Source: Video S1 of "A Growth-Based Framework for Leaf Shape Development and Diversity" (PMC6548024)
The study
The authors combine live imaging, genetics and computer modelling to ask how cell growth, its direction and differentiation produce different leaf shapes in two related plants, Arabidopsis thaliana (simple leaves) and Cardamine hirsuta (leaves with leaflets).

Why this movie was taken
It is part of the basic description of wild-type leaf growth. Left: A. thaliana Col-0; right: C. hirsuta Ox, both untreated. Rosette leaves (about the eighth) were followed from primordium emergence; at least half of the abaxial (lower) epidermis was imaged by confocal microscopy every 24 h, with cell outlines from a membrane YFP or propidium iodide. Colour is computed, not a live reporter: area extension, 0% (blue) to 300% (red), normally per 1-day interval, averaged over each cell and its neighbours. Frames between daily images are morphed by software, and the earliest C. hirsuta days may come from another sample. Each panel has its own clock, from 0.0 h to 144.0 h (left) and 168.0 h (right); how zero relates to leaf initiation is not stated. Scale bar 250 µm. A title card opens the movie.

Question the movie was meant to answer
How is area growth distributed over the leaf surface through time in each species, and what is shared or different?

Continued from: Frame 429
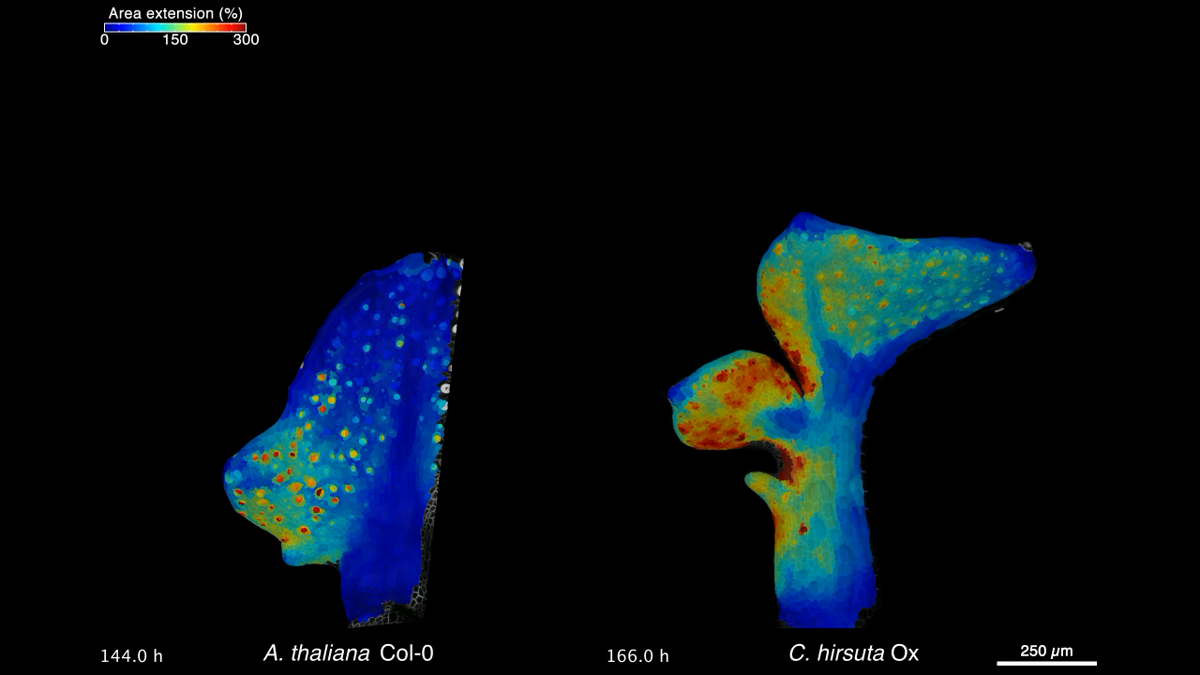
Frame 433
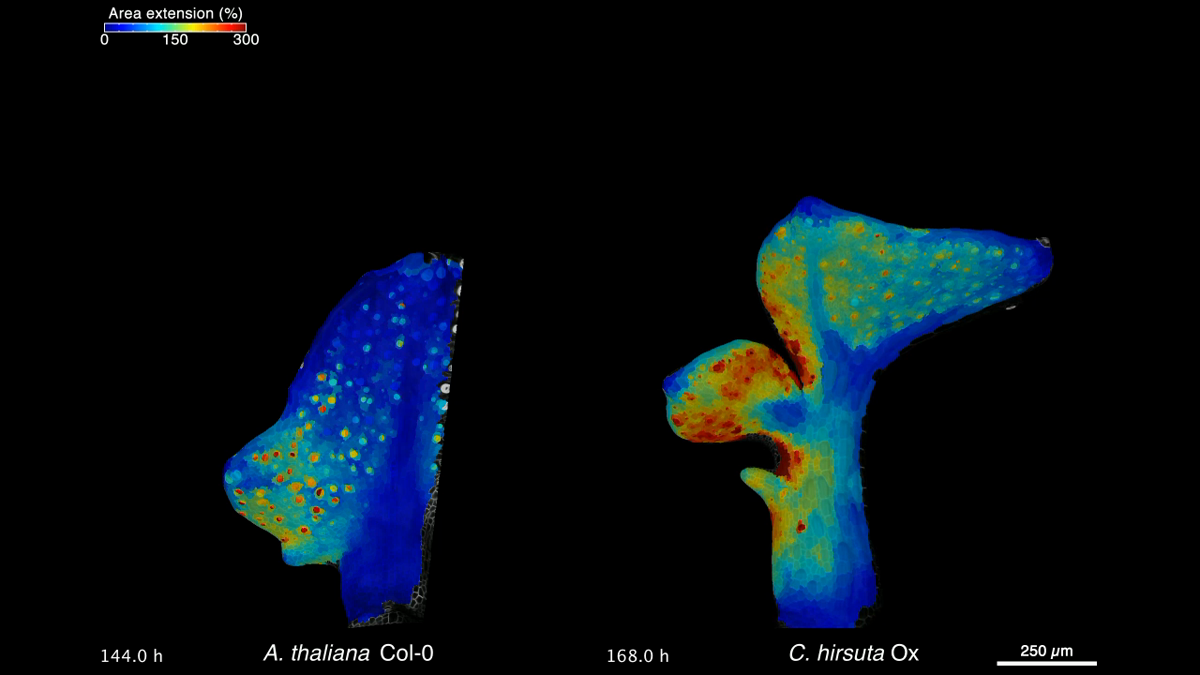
*C. hirsuta* continues the same programme in its last two hours: differentiation spreads through the terminal leaflet while younger tissue keeps growing fast. The leaf lengthens about 4%. The distal terminal lamina eases toward 80–120% per day, leaving its spaced, probably stomatal-lineage spots more distinct, while the cleft margin and lateral leaflet remain near 200–280%.

The two species share fast marginal outgrowths, a slow central axis and tip-to-base slowing. They differ in that *C. hirsuta* keeps its lateral outgrowths growing for longer, beside slow attachments, so they become separate leaflets, whereas *A. thaliana* teeth mature within one blade. Neither STM nor RCO is measured here. From other work, STM and its relatives promote leaflet development (PMC4691893) and RCO represses growth to separate leaflets (PMC12745806). The authors' mutant movies fit this: a *C. hirsuta* leaf lacking STM function extends at nearly 300% over most of its blade and forms no leaflets by 96 h, and one lacking RCO keeps its outgrowths joined as lobes. STM therefore probably slows the early leaf and so prolongs the time for making leaflets. *A. thaliana* remains at its final 144.0 h state.

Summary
Both leaves grow from small primordia as their epidermis expands, with regional differences in rate and duration probably shaping the connected tissue. *A. thaliana* gains 200–300% area per day across nearly its whole young blade until about 50 h. Growth then concentrates at a tooth while the midrib region slows (62.5–85.5 h). From 108.5 h its lamina slows from the tip, and by 144 h growth remains mainly around the first tooth and in scattered, probably stomatal-lineage, spots; the leaf is then about 0.9 mm long.

*C. hirsuta* first forms a slower-growing hook. By 85.5 h its inner margin carries two fast outgrowths, which become a lateral leaflet and part of the terminal leaflet. A lower patch of the same margin speeds up and fades around 96–108.5 h, and a younger outgrowth stands below the lateral leaflet by 129.5 h. Leaflet growth rises around 140.5 h. The terminal leaflet slows distally from 156.5–168 h, while the lateral leaflet and cleft margins remain at about 200–280%. Division, regulators and wall properties were not measured.

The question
In both species, growth is uneven: fast at marginal outgrowths, slow along the central axis and base, and later slowing from the tip. Compare 85.5 and 108.5 h, then 144 h in *A. thaliana* with 168 h in *C. hirsuta*. In *A. thaliana* the teeth mature within one slowing blade. In *C. hirsuta* fast outgrowths beside slow attachments become leaflets, each on its own schedule, and tip-first slowing appears later (156.5–168 h). In the authors' companion movie, leaves of both species treated with the auxin-transport inhibitor NPA form no such outgrowths but keep the slow axis and tip-first slowing, so that background does not depend on marginal patterning.

The movie answers the distribution question clearly for the mapped surface, but the species comparison only partly. Stages are not matched, about half of each leaf may be unmapped, frames blend daily maps that match growth over the preceding day, early *C. hirsuta* data may come from another sample, and growth direction and cause are not shown.

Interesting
1. Isolated cells or small groups outgrow the slowing lamina in *A. thaliana* from 108.5 h and *C. hirsuta* by 166 h. In *A. thaliana* they arise mainly in the distal 40% of the leaf at 120 h and are strongest in its lower half by 144 h. Stomatal-lineage cells may expand later than their neighbours. I am confident of the pattern, which NPA-treated leaves also show, but only moderately of the identity, because neighbour averaging blurs the spots. MUTE or FAMA reporters with unsmoothed single-cell growth would test it.

2. The points of teeth and leaflets slow while tissue behind them grows rapidly (108.5–168 h). Early differentiation at points, perhaps of hydathodes, could make outgrowths broaden. My confidence is moderate, since strong curvature distorts measurement there. Auxin-response and hydathode markers, or ablation of the point, would test it.

3. The *C. hirsuta* rachis margin between leaflets reaches about 250–300% at 166 h, probably spacing the leaflets, while the axis changes from hooked to leaning the other way. The lean need not come from that growth: NPA-treated, *chrco* and *chstm* leaves, which lack separate leaflets, lean similarly, and the slow side is probably the midline. Unequal growth of midline and margin, curling of the leaf or its mounting could be responsible. I am unsure which. Growth-direction maps and imaging of both halves in unflattened leaves would separate these.

